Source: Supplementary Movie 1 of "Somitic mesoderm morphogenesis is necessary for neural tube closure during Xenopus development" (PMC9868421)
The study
The authors use live imaging, targeted knockdown and measurements on fixed Xenopus laevis embryos to ask how the neural plate and the tissues mechanically coupled to it, including the somitic mesoderm beneath it, influence each other's shaping during neurulation.

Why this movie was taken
Wee2 is a cell cycle regulator with expression restricted to the paraxial mesoderm, where earlier work tied it to convergent extension. A Wee2 morpholino was injected to target the somitic mesoderm on one side only (left in the movie); the right side serves as internal control. Cyan shows membrane-GFP, which outlines cells. Single panel: dorsal view of a live neurula on a confocal microscope, anterior at top, posterior at bottom. One frame every 3 min, 37 frames, so about 108 min. No clock or scale bar is visible in the first and last frames.

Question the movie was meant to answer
How does the neural plate on each side of the midline change over time when the somitic mesoderm beneath one side is targeted?

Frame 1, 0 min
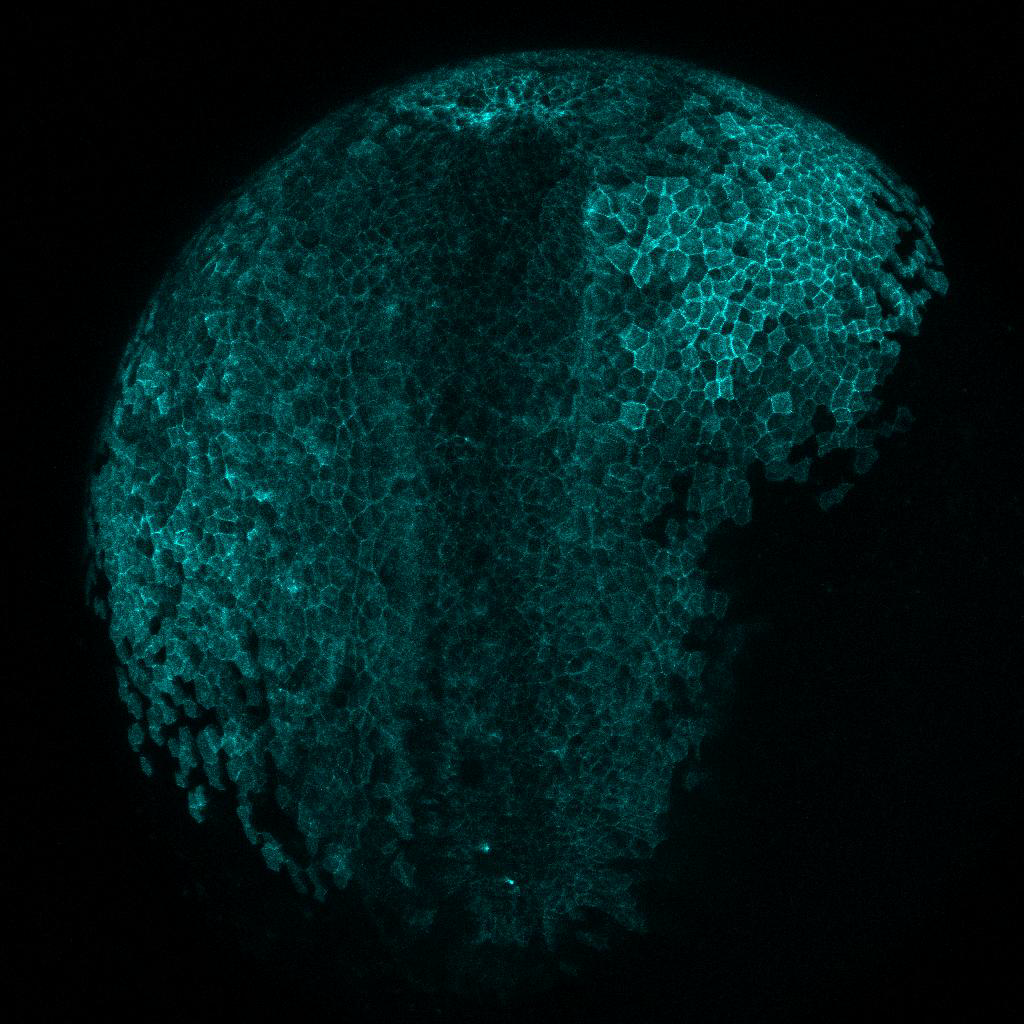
This is a Xenopus neurula whose neural plate is still open, with a shallow trough along its midline and epidermis farther out. Membrane-GFP outlines the surface cells: small, crowded and faint in the plate, larger and polygonal in the epidermis, with a brighter ridge bounding the plate anteriorly. In the trunk the plate reaches beyond the trough: the plate-epidermis boundary cells marked in the authors' companion movie of this embryo lie lateral to it on both sides, near the edge of the labelled tissue on the control side. In normal neurulation, as other work shows, posterior plate cells intercalate and lengthen the plate, apical constriction bends it later, and the epidermis follows passively (PMC9340557). Notochord and somitic mesoderm converge and extend beneath, and may help draw the plate inward.

The experiment tests that coupling by targeting Wee2 in the left somitic mesoderm. Wee2 inhibits Cdk1, so its loss probably lets paraxial cells enter mitosis when they should be intercalating. That mesoderm lies out of view, so the overlying ectoderm must report its effect.

The two sides already look unequal. On the control side, the anterior plate ends at a sharp, straight border, suggesting a forming fold; on the morphant side, it grades into a broad sheet without a clear edge. This could be an early delay, but embryo tilt and patchy GFP inheritance could also contribute, so one frame cannot establish the cause.

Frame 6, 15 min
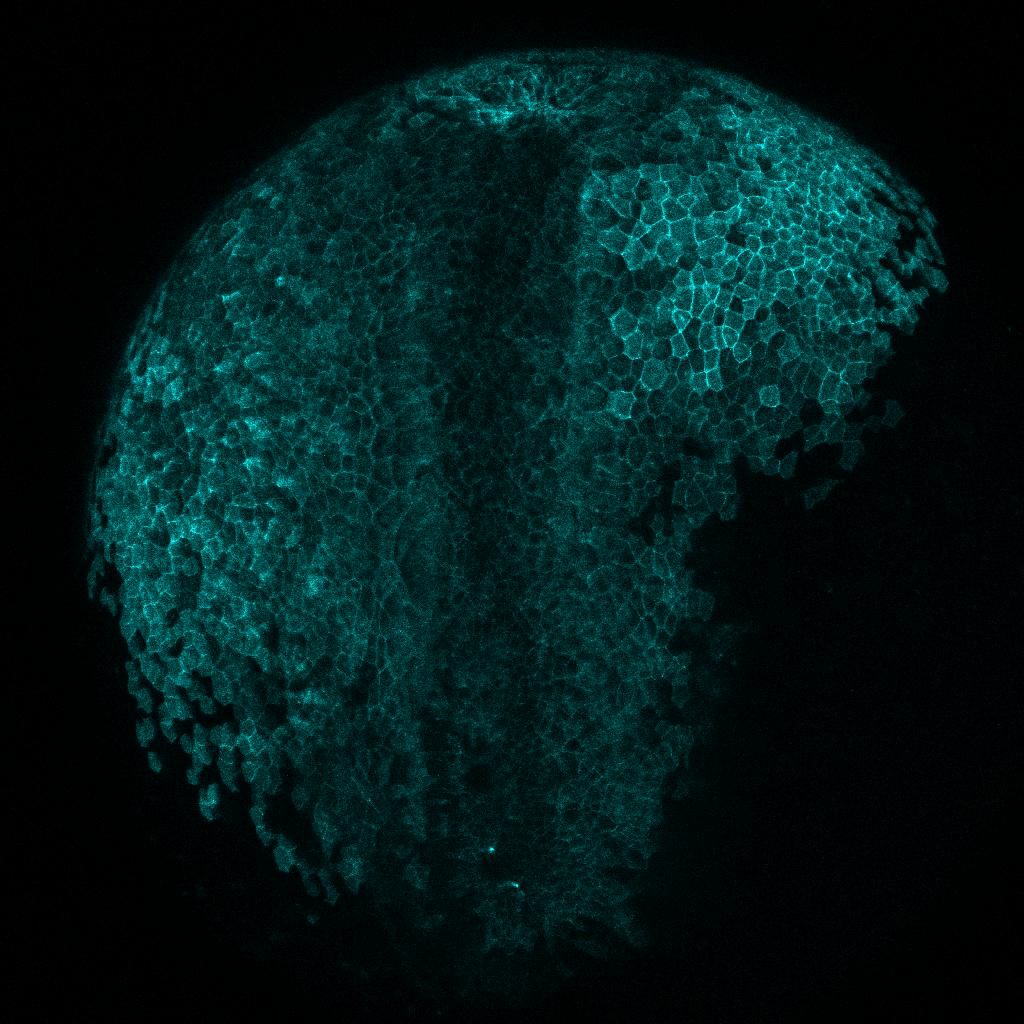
Both sides of the embryo are now converging on the midline. The trough narrows and its floor darkens as it probably sinks, most clearly in the anterior and middle plate, while the posterior plate stays broad and shallow. Identifiable surface cells on each side shift medially in small, steady steps, and in the anterior and middle trunk they also move anteriorly, on the morphant side at least as far as on the control side. Behind them, control-side tissue slips slightly toward the tail, so the surface is already lengthening along the axis. Epidermal cells at the anterior ridge now fan toward it and look stretched, as if the contracting plate or rising fold were pulling on them.

On the morphant side, cells beside the trough are drawn out along the anterior-posterior axis, and a smooth, lens-shaped contour, faintly present at the start, stands out more, probably local buckling at the fold. That border is now easier to place than before, though still softer than the control edge. The morphant side is therefore not immobile: it advances further than the control side in this view, but the midline tissue itself drifts toward the control side, and measured from it the two flanks draw in by similar amounts. Any defect in the hidden mesoderm has yet to block closure movements overhead.

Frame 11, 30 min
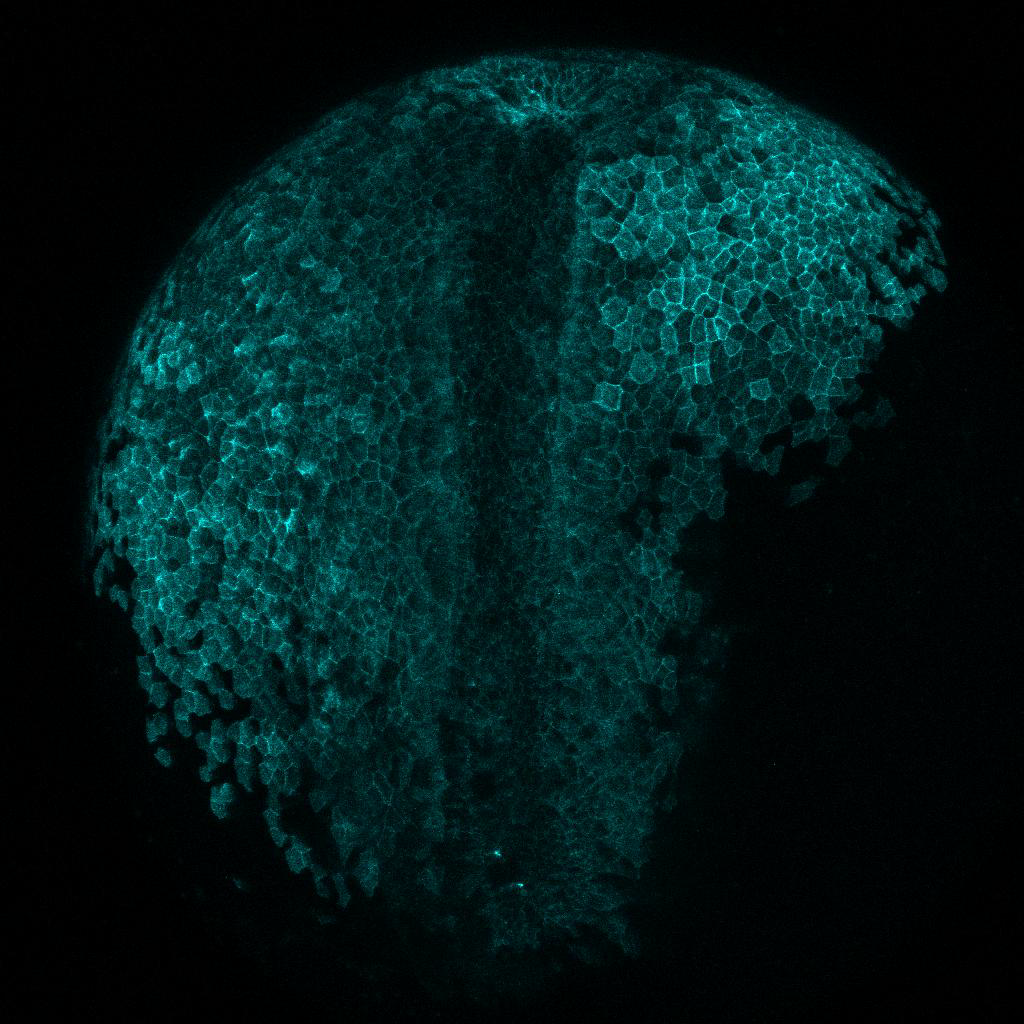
The neural folds are drawing together and the groove between them is becoming better defined, probably through continued plate narrowing and fold elevation. The trough now has nearly parallel borders from the anterior plate well into the trunk, while the posterior plate remains wider and shallower. Anteriorly, the bright ridge shortens across the midline and its epidermal cells point more clearly toward the centre, fitting a pull from the narrowing plate.

On the morphant side, the fold border advances medially and sharpens, carrying the lens-shaped contour inward until it softens beside the groove, and the epidermis behind it keeps pace. Cells on both flanks also move anteriorly in the anterior and middle trunk, and morphant cells do so about twice as far as control cells in the mid-trunk. The surface over the targeted mesoderm therefore shows no loss of anterior movement, although embryo curvature or a slow rotation could produce the left-right difference. Posterior midline landmarks drift slightly toward the control side, so roll inflates the morphant advance and hides some of the control movement. Neither fold has stalled, and no convincing closure delay is visible yet.

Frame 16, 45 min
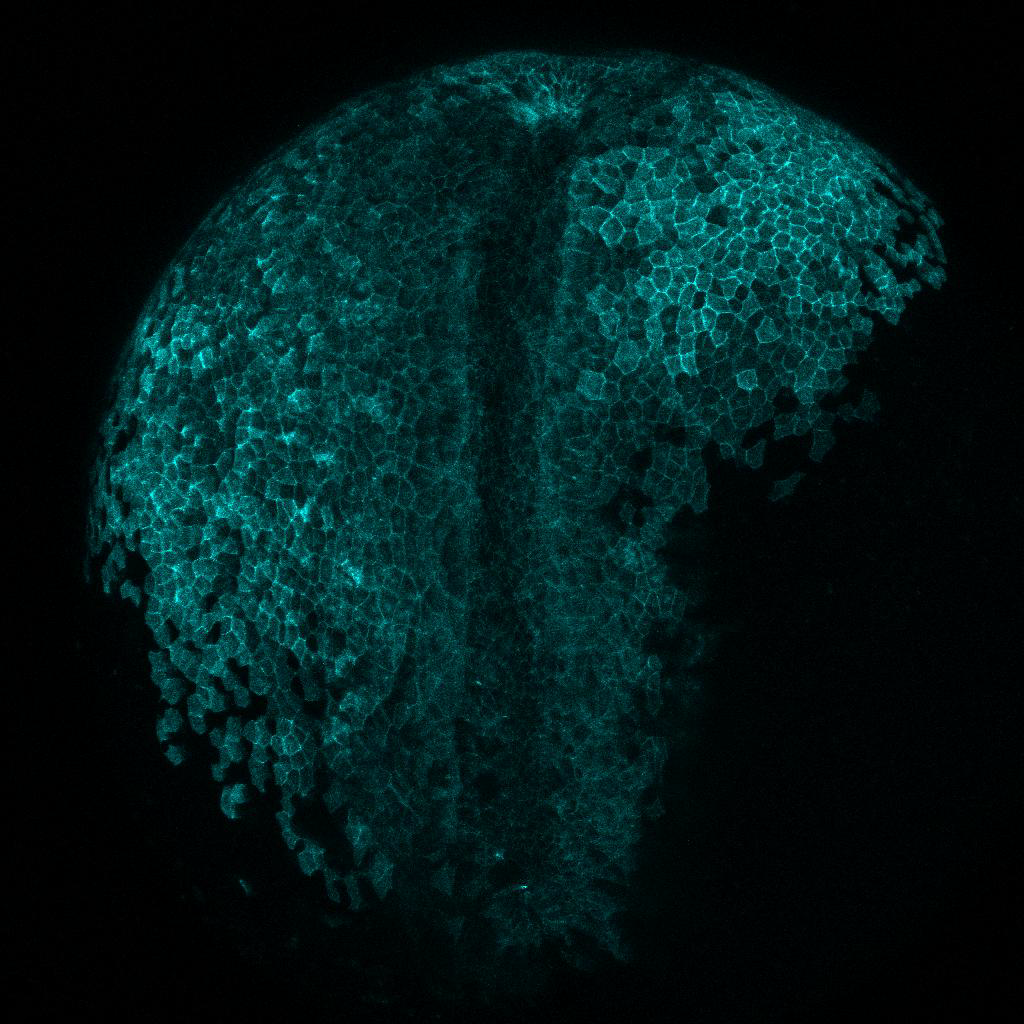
The neural folds keep closing on the midline from both sides, narrowing the trough by a fifth to a third along the mid-trunk. Continued plate convergence and fold elevation probably drive this, with epidermis following: recognizable epidermal cells on each flank move medially by nearly equal amounts. The fold border sharpens along more of the morphant side, though its most anterior plate still merges gradually into the flank. Farther back on that side, a curved, dark slit becomes clearer beside the still-shallow posterior plate. It lies along the plate-epidermis boundary and grows out of a patch of weakly labelled cells present from the start, so it probably marks boundary cells being drawn out, perhaps deepened by the tissue bending there.

Epidermal cells in the mid-trunk shift anteriorly on both sides, slightly further on the morphant side. This shift fades toward the posterior, where control tissue still slips a little tailward, fitting axial stretching, although embryo curvature could contribute. The anterior ridge drifts toward the control side, but the trunk midline hardly moves sideways in this interval, so the equal advance of the two flanks is a fair comparison here. The hidden mesoderm has not visibly stalled closure; any effect on its own convergence remains unseen.

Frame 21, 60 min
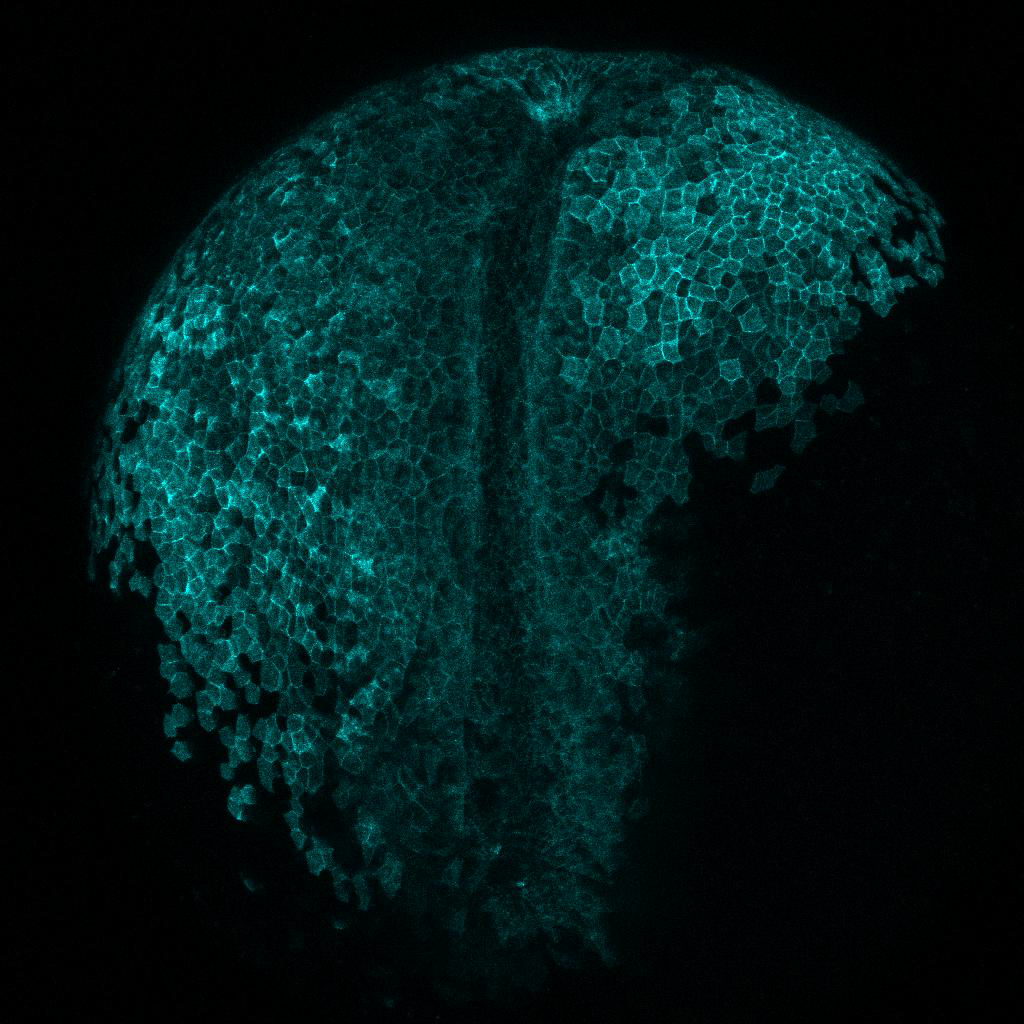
The folds keep closing, and in the trunk the control side now advances further across the view. The trough in the mid-trunk loses about a quarter of its width, and the control border moves medially about one and a half times as far as the morphant border, which becomes a crisper line as that fold forms. Control epidermis likewise moves further medially than morphant epidermis, while morphant cells move slightly further anteriorly.

Much of this imbalance is shared movement. The trunk midline, including landmarks in the posterior plate, has begun to slide toward the morphant side, reversing its early drift. Measured from that midline tissue, the two borders and the two flanks draw in by nearly equal amounts. Farther forward the pattern is the opposite, with morphant epidermis advancing further as the anterior ridge moves toward the control side, so the embryo is probably turning or twisting slowly.

The surface therefore does not yet show a clear lag over the targeted mesoderm. A small one could hide here, because the midline cannot be placed exactly, and unequal pull from the two sides could itself be moving the midline; that is a guess.

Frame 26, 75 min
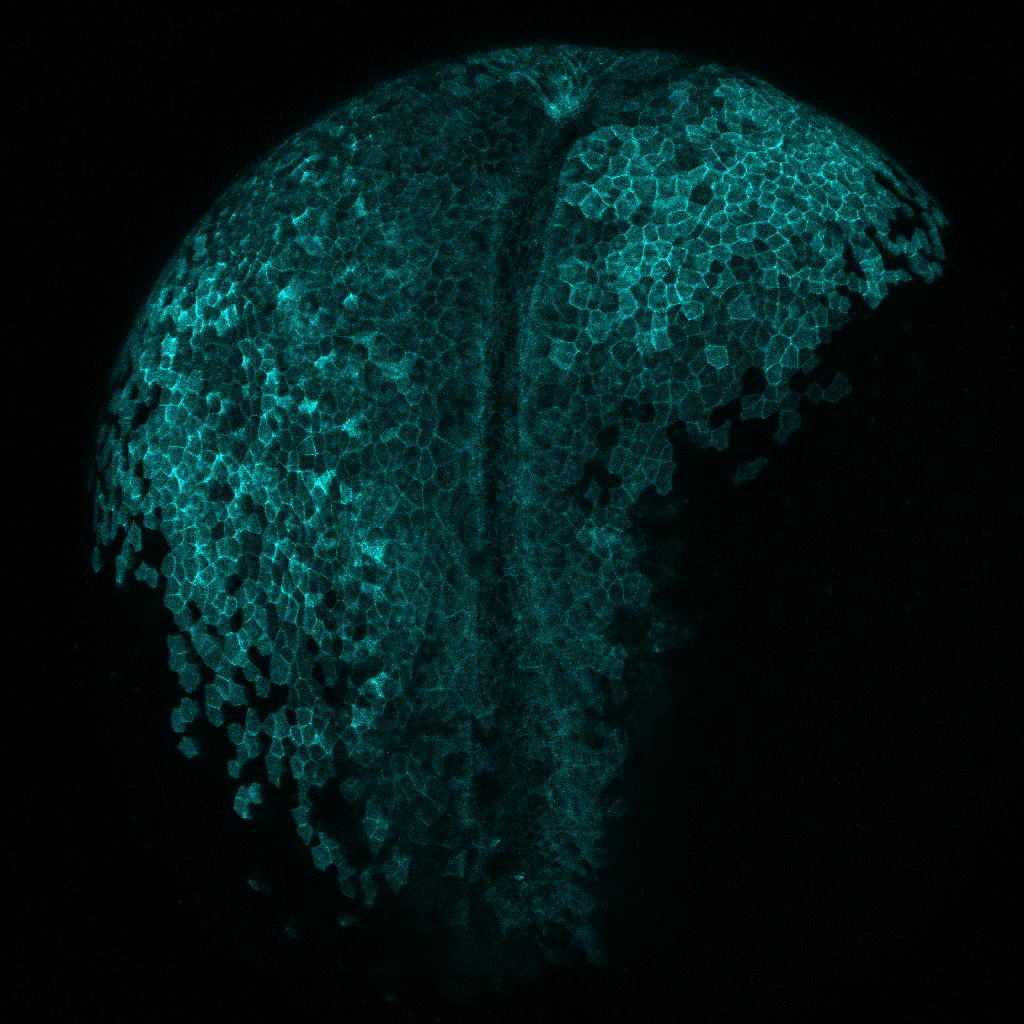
The folds keep closing, and the control side still covers more ground in the trunk, in its epidermis as well as its fold. The mid-trunk trough loses about a quarter of its width; the control border moves medially more than the morphant border, and control epidermis moves medially about one and a half times as far as morphant epidermis in the mid-trunk and about twice as far posteriorly. Morphant cells still move anteriorly somewhat further than control cells.

The plate midline continues to slide toward the morphant side along the trunk, while the anterior ridge shifts the other way and the groove slants between them. Once that slide is taken out, the borders approach the midline about equally and the flanks differ little. At the anterior plate the morphant flank again moves medially nearly twice as far as the control flank. A lead that changes sides along the axis fits slow turning or twisting of the embryo better than a general failure of the morphant side to converge.

Poorly converging mesoderm under the morphant plate would probably reduce the medial pull or add resistance, but that layer stays unseen, and any slowing at the surface is small so far.

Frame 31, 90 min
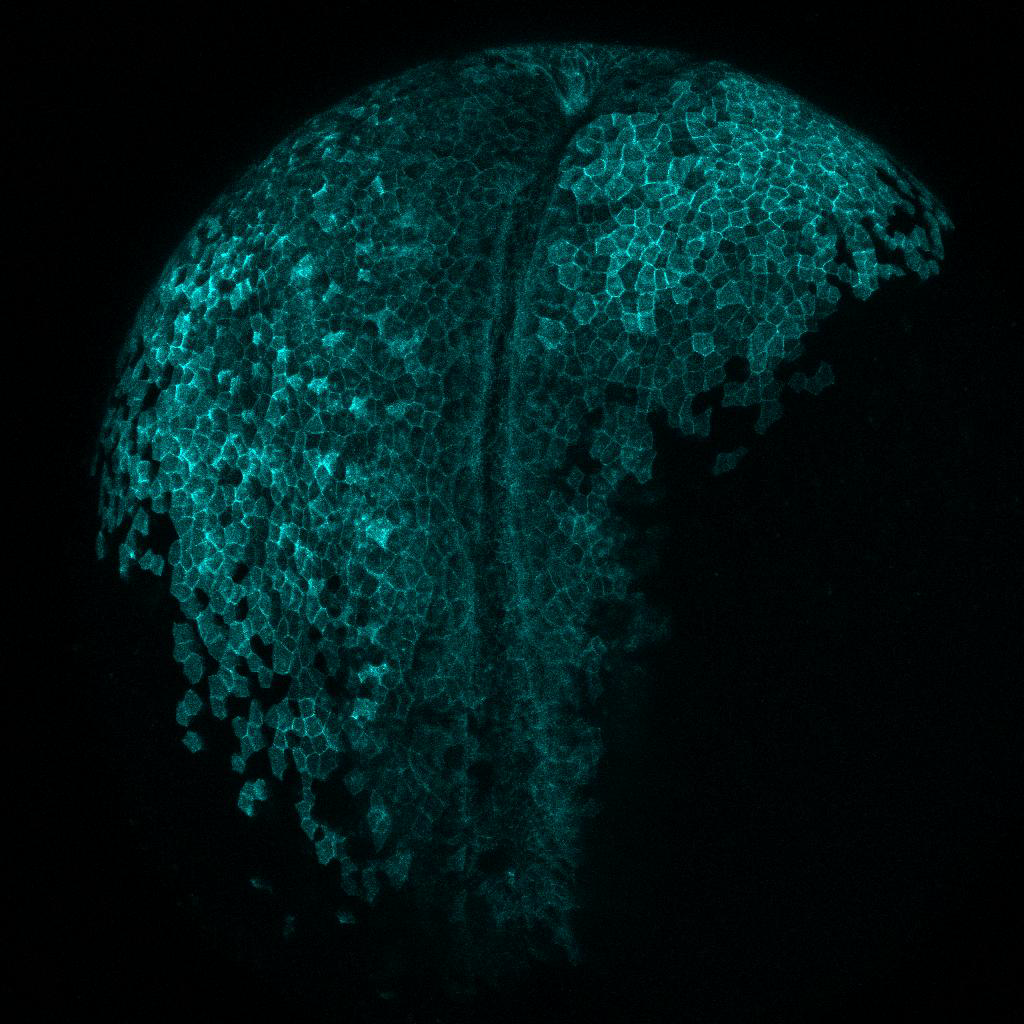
The folds keep closing, and in this view the trunk imbalance deepens: the mid-trunk trough loses about a quarter of its width, almost all of it as the control border moves in. There the morphant border barely advances; farther forward it still creeps medially and sharpens, so the groove is becoming a slit without visible fusion. Posteriorly, control plate and flank draw in strongly while the morphant side hardly moves.

The midline tissue in the trunk also slides toward the morphant side, more strongly toward the tail, and this carries the morphant border away from where it would otherwise arrive. Measured from the midline, both flanks still draw in, with the control flank perhaps slightly faster, although that difference is within the uncertainty of where the midline lies. At the anterior plate the morphant flank advances more than twice as far as the control flank, as the ridge moves toward the control side. Morphant cells also shift anteriorly further than control cells. Together these fit slow turning of the body axis during closure.

Stronger control pull against stiffer or poorly converging targeted mesoderm could also displace the trunk midline, so a mild morphant delay remains possible, but that is a guess.

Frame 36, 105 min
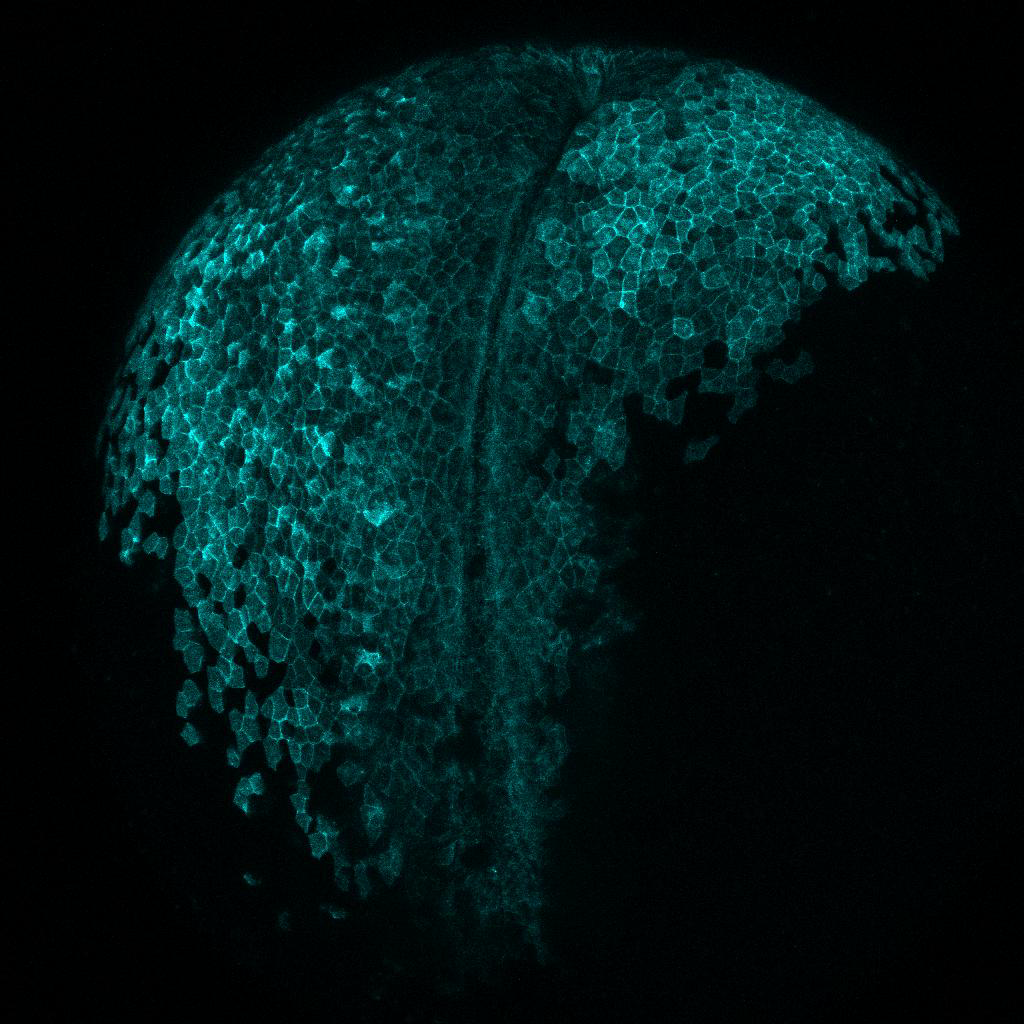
The folds have nearly met, and the seam is being carried toward the morphant side. The mid-trunk groove loses about a quarter of its remaining width as the control border advances and the morphant border moves outward with the seam. No fusion is visible, and a thin groove persists.

Recognizable morphant epidermal cells in the mid-trunk stop moving medially across the view and, farther back, slip slightly outward, but keep shifting anteriorly; control cells move in both directions. The midline tissue between them moves toward the morphant side fast enough to account for this apparent stall. Relative to it, both flanks keep drawing in, the control flank equally or slightly faster. Uniform drift alone does not explain the scene, since tissue between the flanks continues to narrow or tilt out of view.

The anterior ridge shortens and moves toward the control side while the posterior midline swings the other way, and the morphant flank moves anteriorly further than the control flank. These fit a body axis that is turning as well as bending, so rotation contributes to the slanted groove. Control-side pull against poorly converging Wee2-targeted mesoderm could add to the displacement, but that mechanism remains unseen.

